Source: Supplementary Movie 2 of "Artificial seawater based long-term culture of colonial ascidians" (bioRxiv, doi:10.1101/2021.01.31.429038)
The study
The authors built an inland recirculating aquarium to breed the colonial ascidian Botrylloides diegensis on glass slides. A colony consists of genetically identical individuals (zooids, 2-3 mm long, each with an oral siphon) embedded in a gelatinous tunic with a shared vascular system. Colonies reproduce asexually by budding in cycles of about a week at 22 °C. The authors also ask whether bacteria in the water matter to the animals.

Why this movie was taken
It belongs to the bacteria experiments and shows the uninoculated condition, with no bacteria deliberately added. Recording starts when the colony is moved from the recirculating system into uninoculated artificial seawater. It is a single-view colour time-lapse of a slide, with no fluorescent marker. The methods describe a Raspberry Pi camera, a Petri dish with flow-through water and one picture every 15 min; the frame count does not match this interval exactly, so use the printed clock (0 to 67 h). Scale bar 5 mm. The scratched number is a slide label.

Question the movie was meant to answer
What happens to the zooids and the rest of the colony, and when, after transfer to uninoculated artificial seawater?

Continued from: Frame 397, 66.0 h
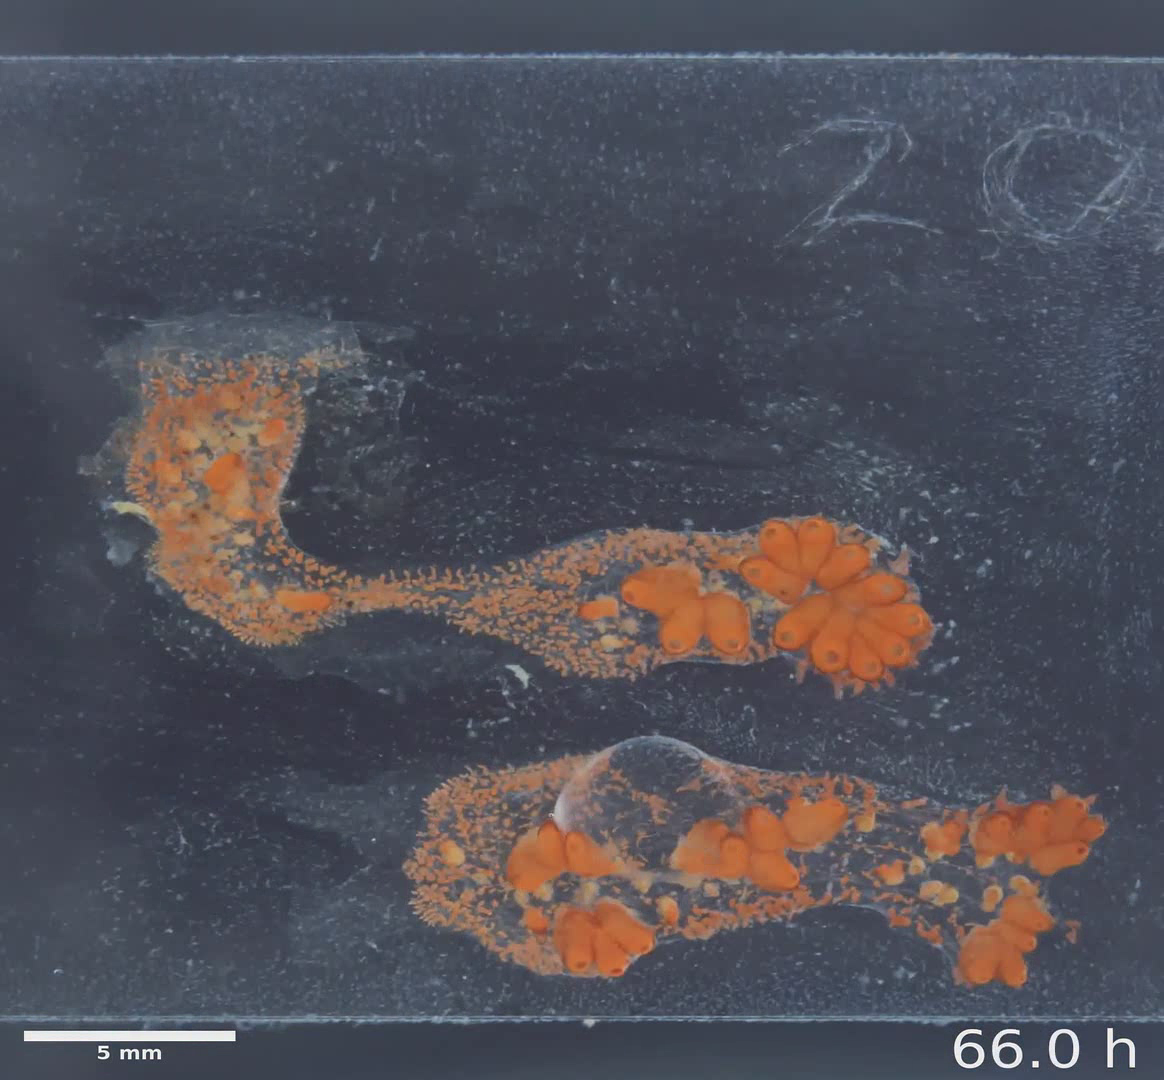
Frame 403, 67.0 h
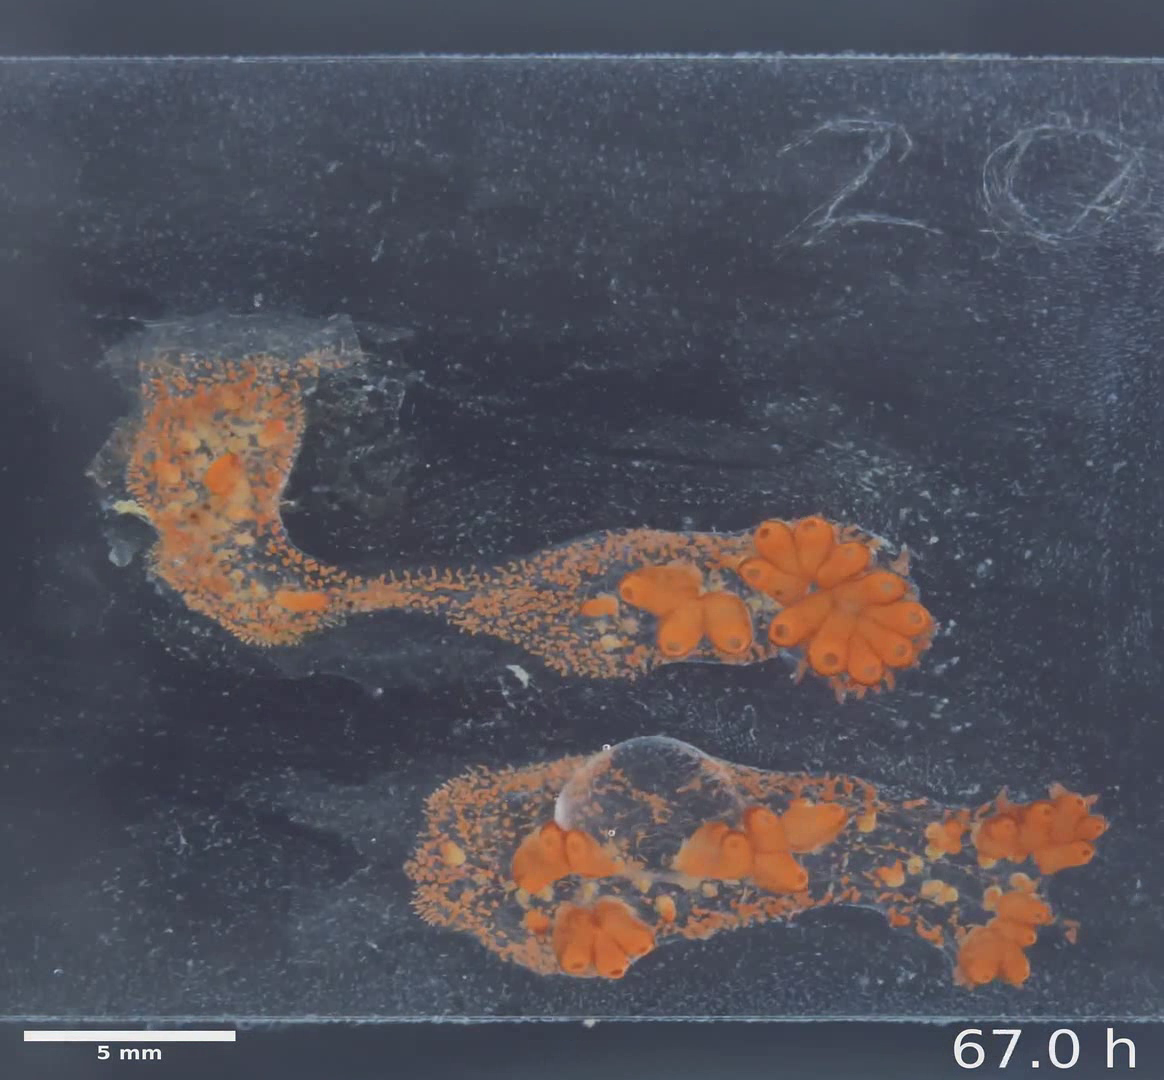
The new zooids keep their oral siphons open, so the generation that appeared at takeover is settling into a feeding-ready state. In the middle group's rosette, the rimmed lumens stay in the same places throughout the hour, supporting siphons over shadows. Openings are also clear in the adjoining arc and in the zooids nearer the bridge, giving the middle group about fourteen, roughly its starting number of zooids. In the lower group, openings sharpen on several zooids in the near-margin and far clusters. The zooids otherwise hold still: their positions shift by less than about 0.05 mm and the rosette's area stays within a few percent, so the rapid filling of the previous hours has levelled off. Pumping itself remains unseen.

Replacement is incomplete: pale remnants persist in the lower group, while the curved group keeps its ampullae but few plump zooids. By 67 h, then, the colony has survived transfer and largely exchanged its zooids since about 34 h, a span comparable with the 24-48 h reported for takeover in Botryllus [PMC7565592, PMC10093557]. Without a matched colony, this movie cannot show whether missing bacteria altered its timing or caused the uneven outcome.

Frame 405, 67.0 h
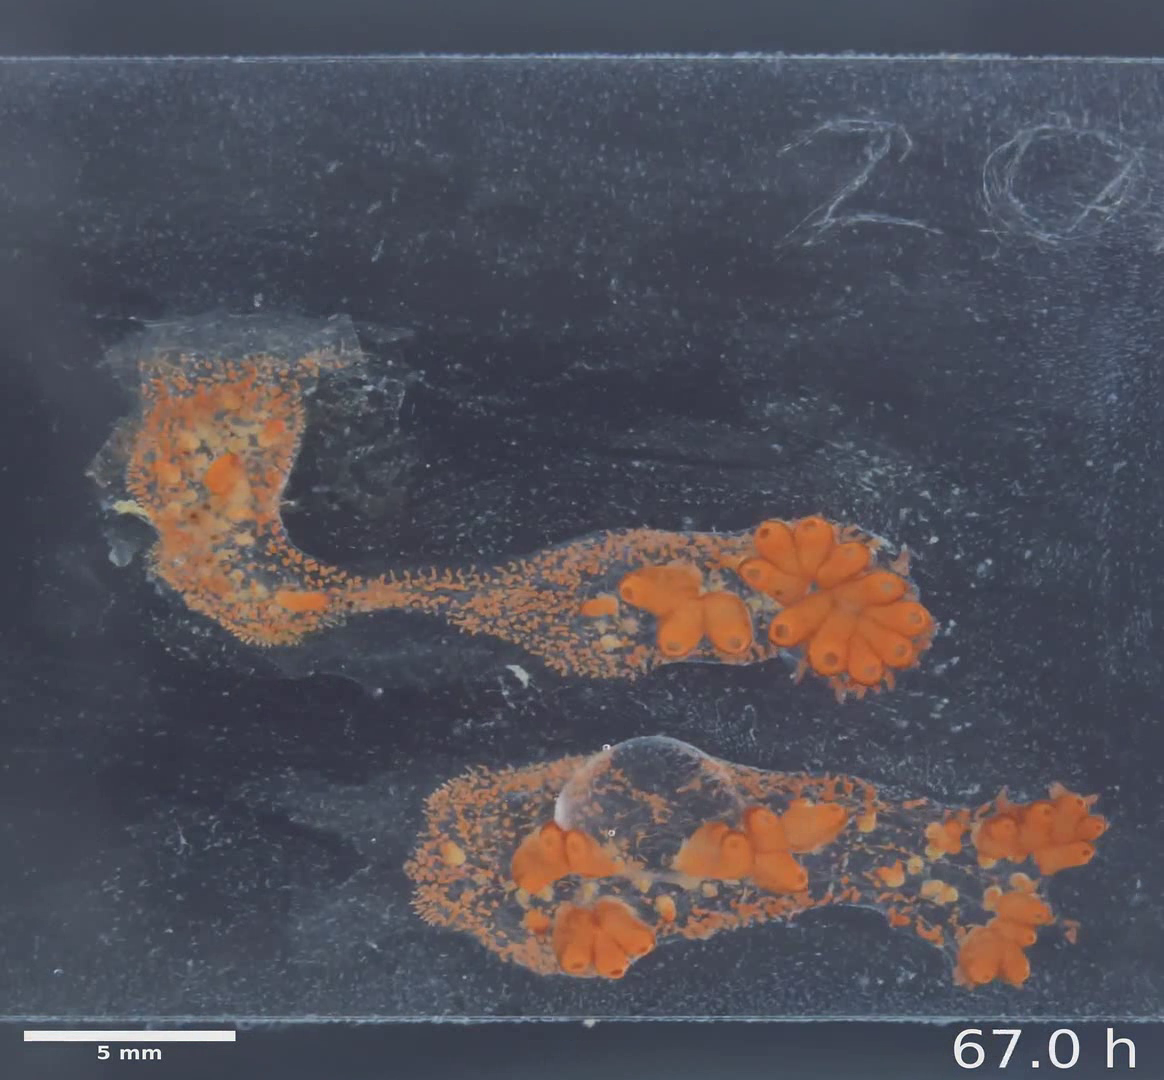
The colony cannot show any change here, because the printed clock stays at 67.0 h and these closing images repeat a single exposure. The open siphons, the pale remnants in the lower group and the ampulla-filled bridge therefore look the same, but this adds no independent evidence that the siphons are being held open or that clearance of old zooids has stopped.

The end state remains a colony with a young, siphon-bearing generation in the middle group, a lower group in which only some zooids have visible siphons, and a curved group that is mostly vessels, ampullae and remnants with few plump zooids. Whether that group would recover later through further budding or keep declining cannot be judged from this movie.

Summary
This *Botrylloides* colony replaces one generation of zooids while its shared tunic and vessels persist. At 0 h the zooids are full, with many siphons open. Within 2.5 h they draw back slightly, probably by muscle contraction. Siphons narrow intermittently from about 5.5 h and most close by 13-16.5 h, in dim light; some reopen at 17-23 h as light returns. From 18 to 27.5 h the ampullae fill with pigmented blood, their share of the bridge rising from about 7% to 27%. Zooids beside the bridge withdraw from about 25 h, and a pale body there collapses at 29-32 h. From about 34 h, adult tissue breaks up region by region, reaching the lower group's tip last (54-60 h). Buds are uncovered beside their parents; they swell as the parents shrink to pale remnants. In botryllids, phagocytes clear dying zooids; that step is not visible here. By 64.5 h the young zooids form clusters, and at 65-67 h siphons open throughout the middle group and on some zooids of the lower group. The middle group ends with about as many zooids as it began; the curved group has only a few.

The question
After transfer, the zooids first contract and partly close their siphons, then regress mainly from 34 to 60 h. The vessels and ampullae survive, and a smaller, unevenly mature generation forms by 67 h. The movie answers what happens and when fairly clearly: compare 0 and 18 h (zooids retained), 27.5 h (ampullae filled), 31.5 h (local collapse), 51.5 h (widespread regression) and 67 h (siphon-bearing zooids). It only partly answers what transfer did. Scheduled takeover fits: in *Botryllus*, siphon activity wanes and ampullae swell with cells beforehand [PMC9720745], and takeover lasts about 24-48 h [PMC7565592, PMC10093557]. The study's other movie, another colony photographed roughly daily for 25 days, also passes through rows of separated ovals, about weekly. It returns to full double rows of zooids, not patchy clusters, so stress here may have advanced takeover or cost replacements. Closure could also be a night-time lull. There is no inoculated control, known budding stage or later cycle, and "uninoculated" does not mean bacteria-free. Feeding and blood flow cannot be seen.

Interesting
1. The curved group loses most of its plump zooids while the middle group, linked by vessels, replaces its own nearly one for one. Buds may compete for shared resources, as injured colonies of this species let only one regenerating zooid mature [PMC8675491], or local bud failure may explain it. The asymmetry is clear; the cause is a guess. Cut the bridge before regression, or trace labelled blood cells across it.

2. Regression is staggered over about a day, reaching the lower group's tip last, whereas in *Botryllus* takeover is described as synchronous across a colony [PMC9720745]. This could reflect bud age, local stress or a travelling signal. I am fairly sure of the order, not of any signal. Stage buds beforehand, map cell death, and repeat in inoculated water.

3. The far ends of the middle and lower groups, with no visible link, both advance the same way, by roughly 1 mm and 2.6 mm after slide drift. The colony in the other movie also extends two limbs side by side, so growth polarity is likely, though a shared response to flow or light is possible. The shift is fairly certain, the cue unknown. Rotate slides, or reverse flow and light separately.

